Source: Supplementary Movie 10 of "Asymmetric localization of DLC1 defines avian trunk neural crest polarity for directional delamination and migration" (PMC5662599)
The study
The authors use chick embryos and cultured neural tube explants to study polarity and migration of trunk neural crest cells, testing the small GTPase RHOA, the RhoGAP DLC1 and the scaffold protein NEDD9.

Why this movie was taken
It shows one neural crest cell from an explant electroporated with a NEDD9 morpholino (to reduce NEDD9 protein) and a single-chain RHOA FRET biosensor, on fibronectin, with beads soaked in the chemoattractant SDF-1 placed nearby. Single panel, confocal. Pseudocolour shows the FRET/CFP ratio, a readout of active RHOA; no colour scale is visible in the frames seen, but warm colours presumably mean a higher ratio. Labels mark side A (facing SDF-1), side B (opposite) and an arrow for the SDF-1 direction. The labelled last frame appears to repeat the first image, so it may not be the end point. No clock; sister movies use 38 s intervals over about 31 min, but this is not confirmed here. Scale bar unlabelled (20 µm in the matching figure legend).

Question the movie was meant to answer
In a cell with reduced NEDD9, how is RHOA activity distributed over time, and how do cell shape and position behave relative to the SDF-1 source?

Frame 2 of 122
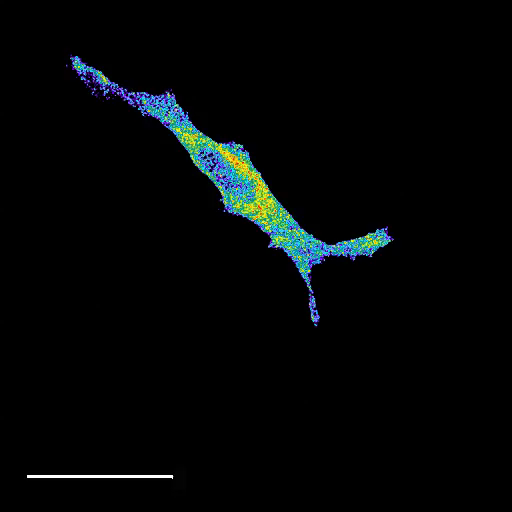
Trunk neural crest cells leave the neural tube and crawl over fibronectin-rich matrix, using front-rear polarity to follow cues such as SDF-1. In many migrating cells, active RHOA drives ROCK and myosin contraction that retracts the rear, while local control of RHOA lets the front extend. DLC1 switches RHOA off by speeding GTP hydrolysis, and NEDD9, an adhesion-associated scaffold, may help position that control. With NEDD9 reduced by the morpholino, the experiment asks whether this cell can still hold a stable RHOA asymmetry and move relative to the SDF-1 beads.

The cell starts elongated and spread, with competing protrusions: one long, tapering process at one end, and at the other a fork into a broader arm and a thin, filament-like one. RHOA activity appears highest in the cell body, along one flank beside an oval low-ratio region that is probably the nucleus. It is mostly lower in the processes, with small patches of higher ratio near two tips, although weak signal makes thin regions noisy. Neither end dominates, so RHOA looks more central than polarised along the long axis. This frame does not mark the SDF-1 side, and one time point cannot show whether the pattern is stable or caused by NEDD9 loss.

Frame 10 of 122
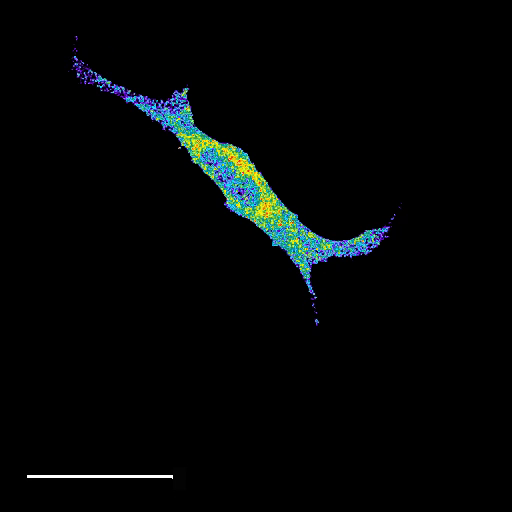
The cell is probing its surroundings with several protrusions at once, while its body hardly travels: the presumed nucleus shifts only about a micrometre toward the fork. A small bulge on the shoulder at the base of the long process widens into a pointed, triangular protrusion, while a small protrusion on the opposite flank pushes out and is withdrawn. Such turnover probably reflects local actin assembly, with only some extensions gaining lasting adhesion to fibronectin. The long process and the broad arm of the fork each end in a faint, fine filament, and the thin branch narrows to a faint, gapped strand while its tip stays put, as if still anchored.

RHOA activity remains high along the same flank of the cell body beside the presumed nucleus, so that pattern persists over this interval. The higher-ratio patch at the tip of the long process flickers on and off before fading, and the one on the broad arm fades too, suggesting brief local activity, though noise in these thin regions could contribute. Neither end has become a clear rear by retracting or accumulating active RHOA. This fits weak polarity, but cannot by itself be attributed to NEDD9 loss.

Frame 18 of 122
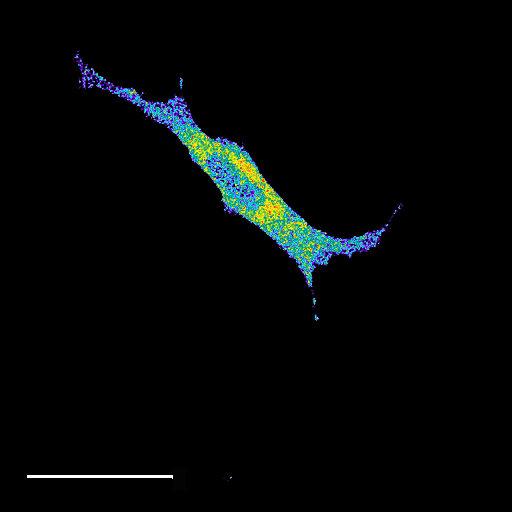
The cell keeps making protrusions and then withdrawing most of them, while its body barely moves. The shoulder protrusion swells into a lobe, narrows to a spike and shrinks to a blunt stub, leaving a fine filament fragment beyond it, perhaps a retraction fibre still attached to fibronectin. A small lobe opposite it comes and goes, and the tip of the long process briefly fans out before narrowing again. Probably actin keeps pushing the membrane out, but adhesions do not mature enough to make one extension dominant.

At the other end, the broad arm thins toward its tip while a small web forms in the fork, and the thin branch breaks up into a beaded strand whose tip hardly shifts, so neither end wins. RHOA activity stays high along the same flank of the cell body, and a new low-ratio margin bulges out beside it. The ratio rises briefly at the shoulder lobe's tip just as it stops growing, and in the fanned process tip as it folds in. Each rise has faded within a frame or two. This fits a short RHOA pulse helping to start withdrawal, but lost adhesion or actin disassembly could do the same, and such thin regions are noisy.

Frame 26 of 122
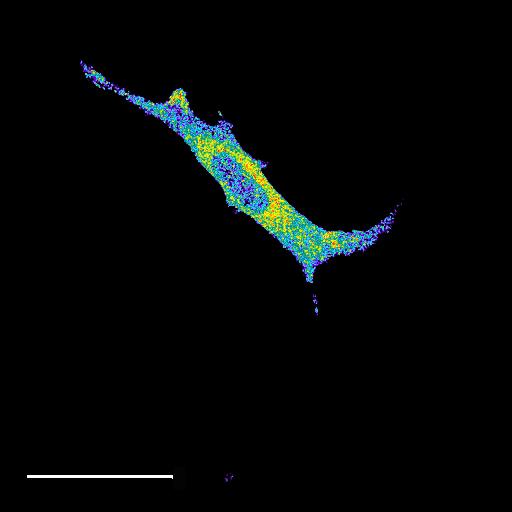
The cell now tries to extend sideways from its body, but the new protrusion fails. The margin beside the high-RHOA flank first shrinks, then pushes out spikes that fill into a broad lobe, which soon collapses to a stub with a small fragment beyond it. A spike farther along the flank also appears and shortens, so actin-driven extension is still scattered. Meanwhile the thick part of the thin branch draws back to a stub at the fork, leaving a broken strand, probably a retraction fibre, with its far end almost still. The broad arm fills out along its end filament, and the presumed nucleus creeps about 1 µm toward the fork.

RHOA activity rises in the lobe while it extends, falls as it broadens, then rises again at its tip as it starts to shrink, fading once only the stub is left. The shoulder protrusion regrows with a low ratio, then brightens at its tip as it becomes more compact. In fibroblasts, RHOA can be active during edge extension as well as retraction (PMC4766498); both may occur here, although each rise lasts only a frame or two in thin, noisy regions. A patch also appears at the base of the broad arm, but the flank band persists and neither end has become a clear RHOA-rich rear.

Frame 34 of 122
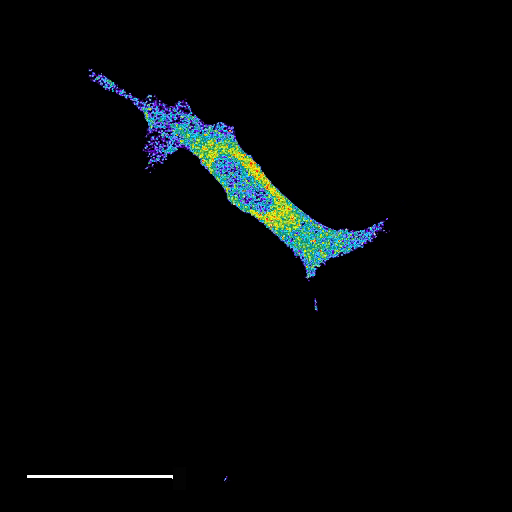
The cell now concentrates its protrusive activity around the base of the long process. The lobe beside the high-RHOA flank regrows, rounds up with a brief RHOA rise, then thins to a low-ratio sideways finger and is withdrawn. The flank opposite the shoulder protrusion swells into a small corner, then abruptly throws out a broad, ragged lobe, so this end becomes a fan with the slender process projecting from it. The ragged lobe appears fast and has a low RHOA ratio, as expected if actin assembly, perhaps Rac-driven, is spreading a thin sheet while RHOA stays low; Rac is not measured here, and thin regions give noisy ratios.

The shoulder's bright tip fades almost at once, so that RHOA rise was brief, and its low-ratio edge persists. Meanwhile the long process and the broad arm both shorten by about 2 µm at their tips. The patch at the arm's base flickers and then fades, so the arm's shortening shows no sustained RHOA rise. The high-RHOA flank band persists and the body barely moves. One end may be gaining protrusive dominance, but no contractile rear has formed and the lobe may yet collapse.

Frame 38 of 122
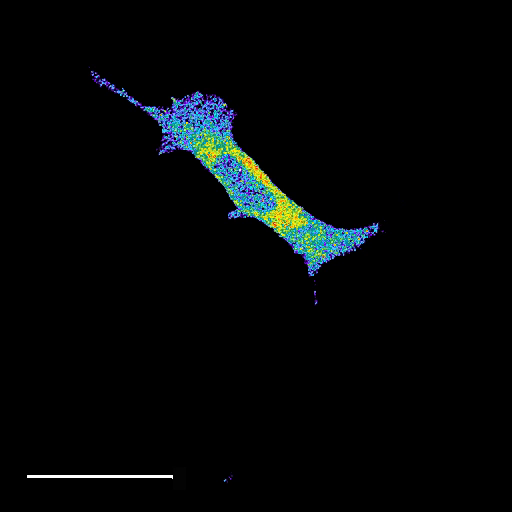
The cell swaps one protrusion for another at the base of the long process. The ragged lobe collapses, as the last note allowed: it rounds into a compact knob, its RHOA ratio rises, and within a few frames it shrinks to a small spike as the ratio falls again. Here the rise comes with the start of withdrawal, which fits RHOA-driven contraction, although thickening of the collapsing sheet could also make its signal look different.

As that lobe retreats, the opposite shoulder first flattens, then swells quickly into a broad, rounded sheet with a low RHOA ratio, probably driven by branched actin assembly. The two sides may be competing for limited actin regulators or membrane, but the movie cannot test this. A small spike also pushes out beside the presumed nucleus, away from the high-RHOA band. That band persists, the body stays in place, and the broad arm's tip shortens only slightly, so protrusion is shifting sides without moving the cell.

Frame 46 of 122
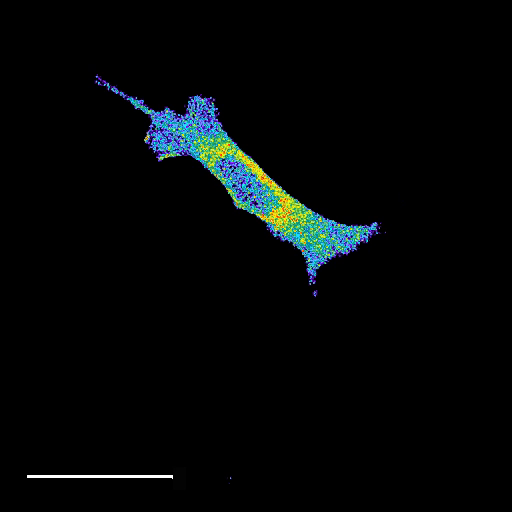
The cell now splits its protrusive activity between both sides of the long process's base, so neither lobe can steer it. The broad shoulder sheet narrows as it reaches outward, then falls back within a few frames with no visible RHOA rise. The opposite flank spreads into a squared lobe, and the shoulder soon pushes out again. Since both lobes now coexist, strict competition for shared actin regulators looks less likely than the last note suggested.

Both lobes stay mostly low in RHOA activity, but thin patches of higher ratio flash along the squared lobe's edge just before it partly withdraws, and at the shoulder's tip before it narrows slightly. The small spike beside the presumed nucleus widens into a knob whose ratio rises at its largest size, then sinks back into the body outline within a frame. Brief RHOA activation may therefore help end some extensions, although noise at thin edges could mimic this.

The central high-RHOA band persists. At the fork, the strand left by the thin branch recedes by just over a micrometre, while the broad arm's base keeps widening along its outer edge, turning this end into a low-ratio wedge. This slow spreading contrasts with the quick lobes opposite. The body barely moves and the cell still forms no contractile rear.

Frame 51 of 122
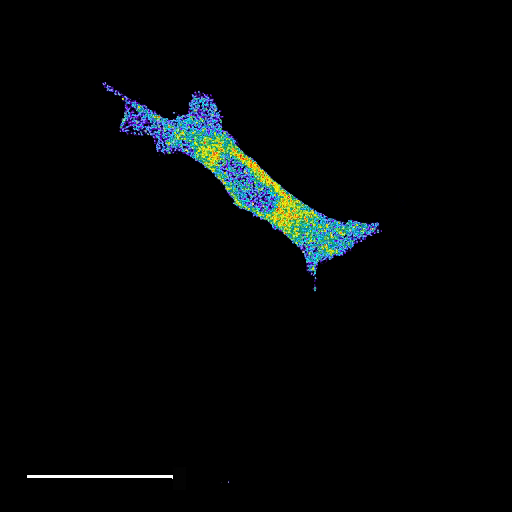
The cell moves its protrusive edge outward along the long process instead of steering with the two lobes at its base. The squared lobe loses its corners and narrows, while a new sheet opens from the process beyond it and becomes a squared flap with a mostly low RHOA ratio. Actin assembly is probably spreading membrane beside the process, perhaps using its existing adhesions as a foothold. The process tip meanwhile draws back a little.

The shoulder stretches into a finger, broadens at its end with a side spike, then loses the spike and shortens. RHOA activity rises at the squared lobe's corner and along the shoulder's outer edge just before each withdraws. This fits RHOA helping to end extensions, though thin edges remain noisy.

At the opposite end, the thin branch is already only a stub with a short broken strand, and the strand's end recedes by a further micrometre or so. The broad arm keeps its tip and its widened base. The high-RHOA flank band persists and the presumed nucleus shifts by less than a micrometre toward the fork, so the cell shows no sustained rear retraction.

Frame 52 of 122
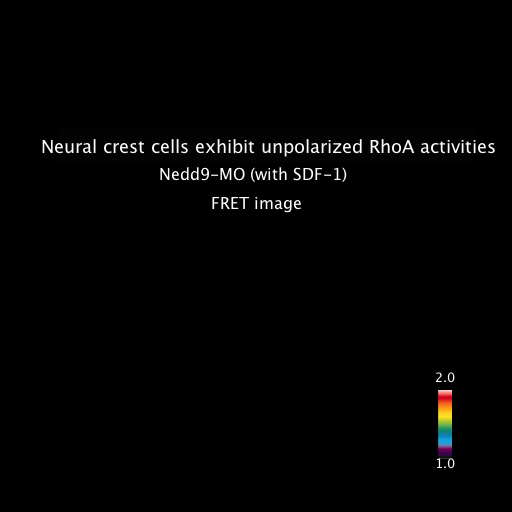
No new cell behaviour can be read here, because a title card replaces the cell. The recording probably ended at the previous frame: 50 cell images at 38 s would span about 31 min, matching the sister movies.

The card's scale runs from 1.0 to 2.0 and confirms how the ratio was read. Averaged over pixel noise, the flank band and the cytoplasm capping both ends of the presumed nucleus sit around 1.5, and the thin processes and lobes nearer 1.1 to 1.3. These are relative biosensor readings, not amounts of active RHOA.

The authors call RHOA activity unpolarised. Over this run, that fits the absence of a RHOA-rich rear: the cell kept active RHOA around its nucleus, extended and withdrew lobes, and moved its presumed nucleus only about 4 µm. RHOA was not uniform, however, and its brief rises at edges did not build a contractile rear. In the paper's control movie with SDF-1, active RHOA stays concentrated toward the back while the cell moves toward the source. NEDD9 may normally help turn SDF-1 signalling into stable polarity, but one cell of each kind cannot show that.

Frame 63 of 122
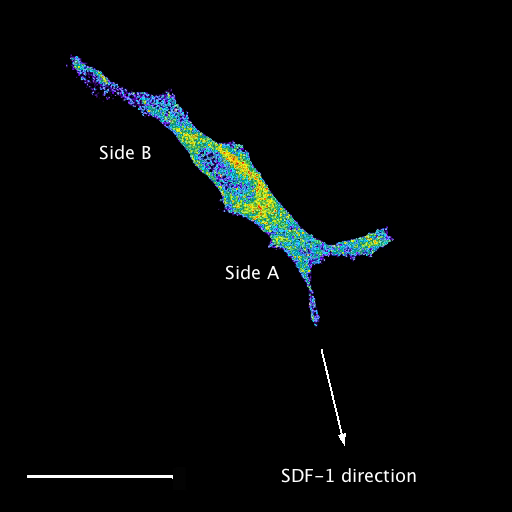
The cell shows no new behaviour here: its shape and RHOA pattern match the start of the recording, so this is the first image shown again with labels, not a cell that has returned to its earlier form.

The labels do give the earlier events a direction. The fork is side A, facing SDF-1, and its thin branch points almost straight toward the source; the long process is side B. The large, short-lived lobes at the base of that process therefore formed on the side away from the attractant, while the branch aimed at SDF-1 thinned to a broken strand within the first 12 minutes or so and kept receding. Side A's lasting gain was a broader arm base, widened mainly along the edge turned away from the source.

In this image active RHOA runs along the central flank and around the end of the presumed nucleus nearer side A, with similarly low ratios toward both ends, so neither side is a clear RHOA-rich rear. That fits poor coupling of SDF-1 sensing to protrusion and RHOA control, perhaps because NEDD9 is reduced. The local SDF-1 gradient is not shown, however, so a weak cue remains possible.

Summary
Migrating neural crest cells need a protruding front and a contractile rear, partly organised by where RHOA is active. This NEDD9-depleted cell ran its protrusion machinery without settling on either. Times assume 38 s per frame, and distances a 20 µm scale bar. At the start (frame 2), it had a fork on side A, facing SDF-1, and a long process on side B. RHOA activity was highest along one flank and around the presumed nucleus, and lower in the processes. By about 11 min (frame 20), small protrusions had come and gone and the branch aimed at SDF-1 had collapsed to a stub and a broken strand. From about 20 to 23 min (frames 34–38), large low-RHOA sheets, probably actin-driven, spread and collapsed at the base of the side B process, and more followed. By about 31 min (frame 51), the side B process had shortened by 7–8 µm, the strand's end had receded by about 6 µm, and the broad arm's base on side A had widened into a wedge. Over the run, the presumed nucleus crept about 4 µm toward side A.

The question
The movie answers the question partly. RHOA activity was uneven but never higher at the back: the band beside the presumed nucleus persisted in frames 2, 18, 38 and 51 at a ratio near 1.5. The side B and side A thirds of the cell began nearly equal (1.25 and 1.28), and side B later became slightly lower (1.22 and 1.34) as low-ratio lobes spread there. In the control cell of Supplementary Movie 7, also with SDF-1, the back third stayed about 0.3 above the front third and the high-RHOA region advanced about 14 µm. Here the nucleus moved roughly 50° off the SDF-1 arrow, and the branch aimed at the source withdrew (labels in frame 63), so this is not convincing chemotaxis. One cell of each kind, without a clock or visible gradient, cannot show that NEDD9 loss caused this.

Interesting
1. Many small extensions showed a one- or two-frame RHOA rise as they stopped growing or began to withdraw (frames 12, 24, 35, 40, 43 and 50). This agrees with other cells in which high active RHOA preceded retraction (PMC8942371). But one lobe also rose while extending (frames 21–22), the large shoulder sheet fell back without a rise (frames 39–41), and thin edges are noisy. Low to moderate confidence. Test by correlating edge speed with ratio across cells, using a RHOA-insensitive sensor and ROCK inhibition.

2. Large sheets formed repeatedly at the base of the side B process, away from SDF-1, and rarely lasted. Existing adhesions or a local Rac bias may make this a favoured site. Focal adhesions disassemble faster in NEDD9-null mouse fibroblasts (PMC3324407), which might help explain short lifetimes. The location is clear; the cause is a guess. Test by imaging paxillin and Rac activity, and by moving the beads.

3. The side B process shortened while the nucleus shifted toward side A and the arm's base there widened, without lasting RHOA enrichment in that process. Tension from the central high-RHOA region, or adhesion loss, might pull the process in. Moderate confidence in the movement, low in the mechanism. Test with nuclear and myosin markers, fixed reference beads, and laser cutting of the process.

